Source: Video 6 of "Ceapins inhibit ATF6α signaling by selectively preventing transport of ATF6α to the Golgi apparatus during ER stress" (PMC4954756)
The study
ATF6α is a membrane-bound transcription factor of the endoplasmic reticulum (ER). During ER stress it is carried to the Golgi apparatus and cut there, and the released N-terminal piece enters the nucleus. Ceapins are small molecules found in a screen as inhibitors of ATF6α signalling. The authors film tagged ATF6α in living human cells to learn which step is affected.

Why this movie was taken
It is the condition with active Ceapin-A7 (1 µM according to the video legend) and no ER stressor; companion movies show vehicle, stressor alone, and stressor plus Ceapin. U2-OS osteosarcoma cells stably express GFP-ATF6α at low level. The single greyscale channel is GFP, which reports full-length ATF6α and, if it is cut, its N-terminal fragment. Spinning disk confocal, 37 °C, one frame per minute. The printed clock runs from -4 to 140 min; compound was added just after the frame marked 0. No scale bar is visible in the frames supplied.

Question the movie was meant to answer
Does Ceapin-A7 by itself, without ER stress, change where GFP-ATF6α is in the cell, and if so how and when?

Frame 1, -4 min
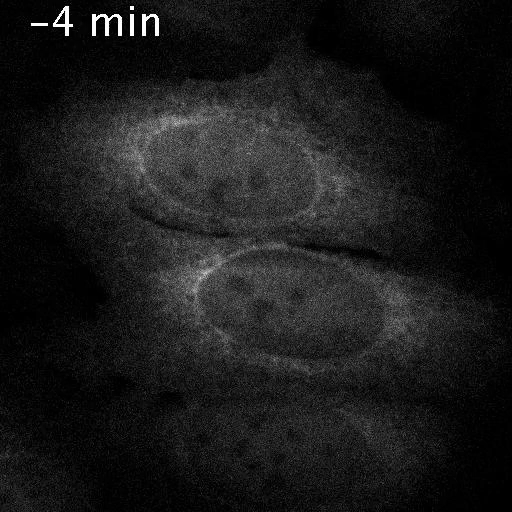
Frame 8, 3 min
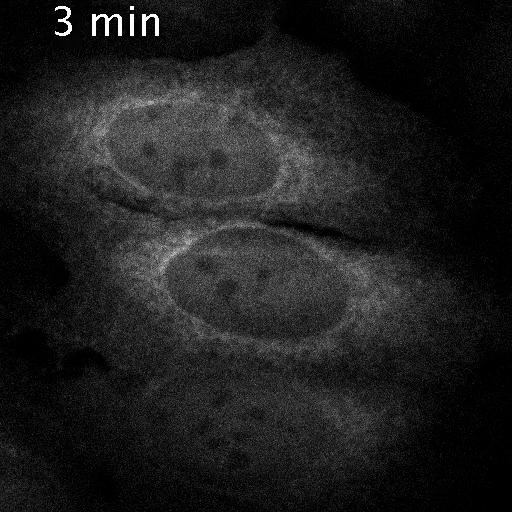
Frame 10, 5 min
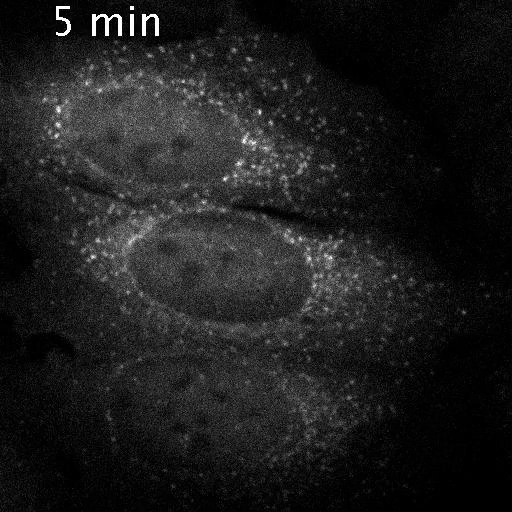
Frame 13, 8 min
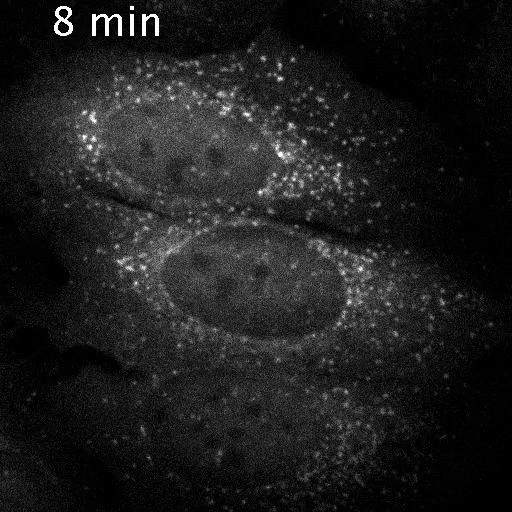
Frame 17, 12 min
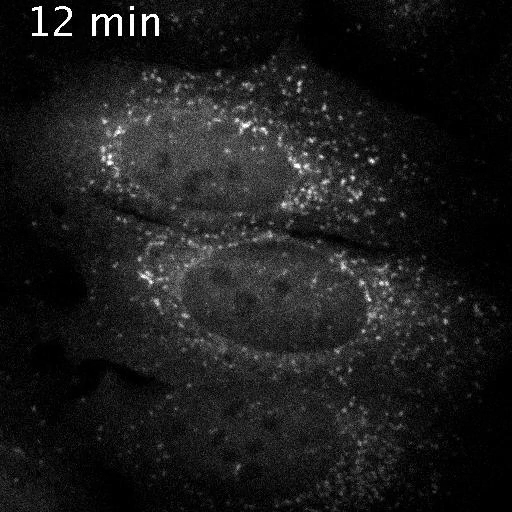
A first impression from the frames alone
GFP-ATF6α switches from diffuse ER to many foci within about one minute, nearly together in cells of different brightness. Frames: the ER haze is only slightly grainier at 4 min. At 5 min many separate foci are present in both brighter cells and the dim one while the haze falls, and by 6 min most of the change is done. Knowledge: new GFP cannot be made and mature that fast, so existing membrane protein must have been gathered. Inference: a lag of several minutes followed by an abrupt step, with timing that depends little on expression, suggests a drug threshold with cooperative capture. Slow mixing followed by fast capture would look the same. No stressor is present, so the drug acts on resting ATF6α.

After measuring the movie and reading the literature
Drug gathers ER protein into dots within minutes
About five minutes after Ceapin-A7 is added, a stress-sensing protein spread through the ER gathers into many dots within one to two minutes in all three main cells filmed, a result the paper already shows; the same doses act after one to two minutes in other movies, so the delay is probably set by delivery of the drug.

The membrane-bound stress sensor GFP-ATF6alpha lies diffusely in the ER of these unstressed cells. Between 4 and 5 min after Ceapin-A7 it gathers into dots in 3 of 3 main cells. Foci signal in the top, middle and dim cells goes from 28, 15 and 1 to 136, 80 and 22, and is near the 10-15 min level at 6 min. Two parts of the observation do not hold fully: the haze clearly falls in only 1 of 3 cells, and brightness per dot rises for half an hour.

The reader inferred a cooperative threshold. No tracer, dose series or sub-minute imaging exists, so this cannot be tested directly. The companion movies argue against it: in 2 of 2 drug-and-dose pairs the lag differs, about 5 min in Videos 4-6 but 1-2 min in Videos 8-9, where the rise takes several minutes. The field also slides after liquid addition. Onset falls within 2 min of the peak of this slide in 5 of 5 Ceapin movies, and the vehicle movie slides and brightens without making lasting foci. This fits delivery, mixing or cooling as the cause of the lag. It is only a correlation: in Video 8 foci come before the peak, the slide is much smaller in the fast movies, and slow and fast sets were different experiments. Nor are cells always synchronous; one cell in Video 5 and one in Video 9 lag their neighbours.

The source paper proposed a drug-stabilised oligomer. Later work from the same laboratory showed that Ceapin ties ATF6alpha to peroxisomal ABCD3, without which foci do not form. Filling of ready-made sites agrees with counts that are mostly reached within about 2 min in 16 of 17 cell regions. But counts scaled to the brightest dots fall in all 3 regions of Video 4, as merging or unequal growth would give, and this movie has no peroxisome marker. I keep site filling as a possibility only.

The finding is already in the paper. Figure 1N prints this field with foci at 5 min; 5-min foci recur in Fig. 1 supplement 3; the text calls formation rapid. Inactive A5 gives none, washout reverses it, and cycloheximide does not stop it. Endogenous ATF6alpha is already in small foci that Ceapin leaves unchanged, so the claim covers the tagged protein only. What is left is minute-scale timing detail, and interest is low. Perfused drug with a tracer, a peroxisome marker and second-scale imaging would decide between delivery and threshold.

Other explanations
1. Cooperative intracellular threshold (first reader). For: 3 of 3 cells switch in one interval. Against: equal doses, unequal lags (2 of 2 pairs); graded rise in Videos 8-9. A sharp threshold on top of slow delivery is not excluded at 1-min sampling. About 15%.
2. Drug-stabilised oligomer (source paper, Fig. 7). For: speed, reversibility; and size-relative counts fall in some cells as expected for coarsening. Against: ABCD3 dependence and in vitro ATF6alpha-ABCD3 binding. About 10% as main cause, may contribute.
3. Brief cooling slows capture until rewarming. For: excursion peak near onset. Against: Video 8 onset precedes the peak; no temperature record. About 15%, overlaps with delivery.
4. Focus or motion artefact for the foci. Against: 1 of 1 vehicle movie has the same disturbance without lasting foci; foci persist to 140 min. Under 1%. It does explain the pre-onset brightening.
5. New synthesis. Against: speed, and foci at 3 min after cycloheximide (Fig. 2 supp. 1). Excluded.
6. Timing independent of expression. 3 of 3 cells agree here within 1 min, but Video 5's left cell reaches 0.06, 0.18, 0.32 at 5, 6, 7 min against 0.28, 0.69, 0.75 in the central cell, and Video 9's right cell lags (0.06 against 0.53-0.56 at 2 min). Not a rule; expression was not separated from focus, height or uptake.

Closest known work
Nearest: PMC4954756 (source; opened): same rapid, reversible foci without stress, this field printed in Fig. 1N; explains them by oligomers; gives no minute-scale per-cell curves. PMC6588346 (Torres 2019; passages opened): capture sites are peroxisomes via ABCD3, tested also in U2-OS GFP-ATF6alpha cells; fixed cells at 30 min to 4 h in the passages read, no onset kinetics. PMC4954757 (companion; passages opened): discovery and potency (A7 IC50 about 600 nM). PMC10410513 (not opened, abstract only): natural ER-peroxisome tethers. Left as new: only minute-scale timing and the note that lag differs between movies at equal dose; a refinement, not a finding.

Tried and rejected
Absolute thresholds bias against dim cells, so noise-scaled, pre-frame-scaled and brightness-scaled counts were added; the last disagrees with a strictly fixed site number and lowered that claim. A median-filtered ring was too blunt for haze loss. Vehicle fractions of plateau are meaningless and ignored. Printed drug labels inflate whole-field values in Videos 8-9 at the label frames, so cell boxes were used. The idea that foci wait for the excursion peak was rejected by Video 8. A check returned nothing and was rerun as a check. A search for Ceapin foci kinetics returned only the source paper as relevant.

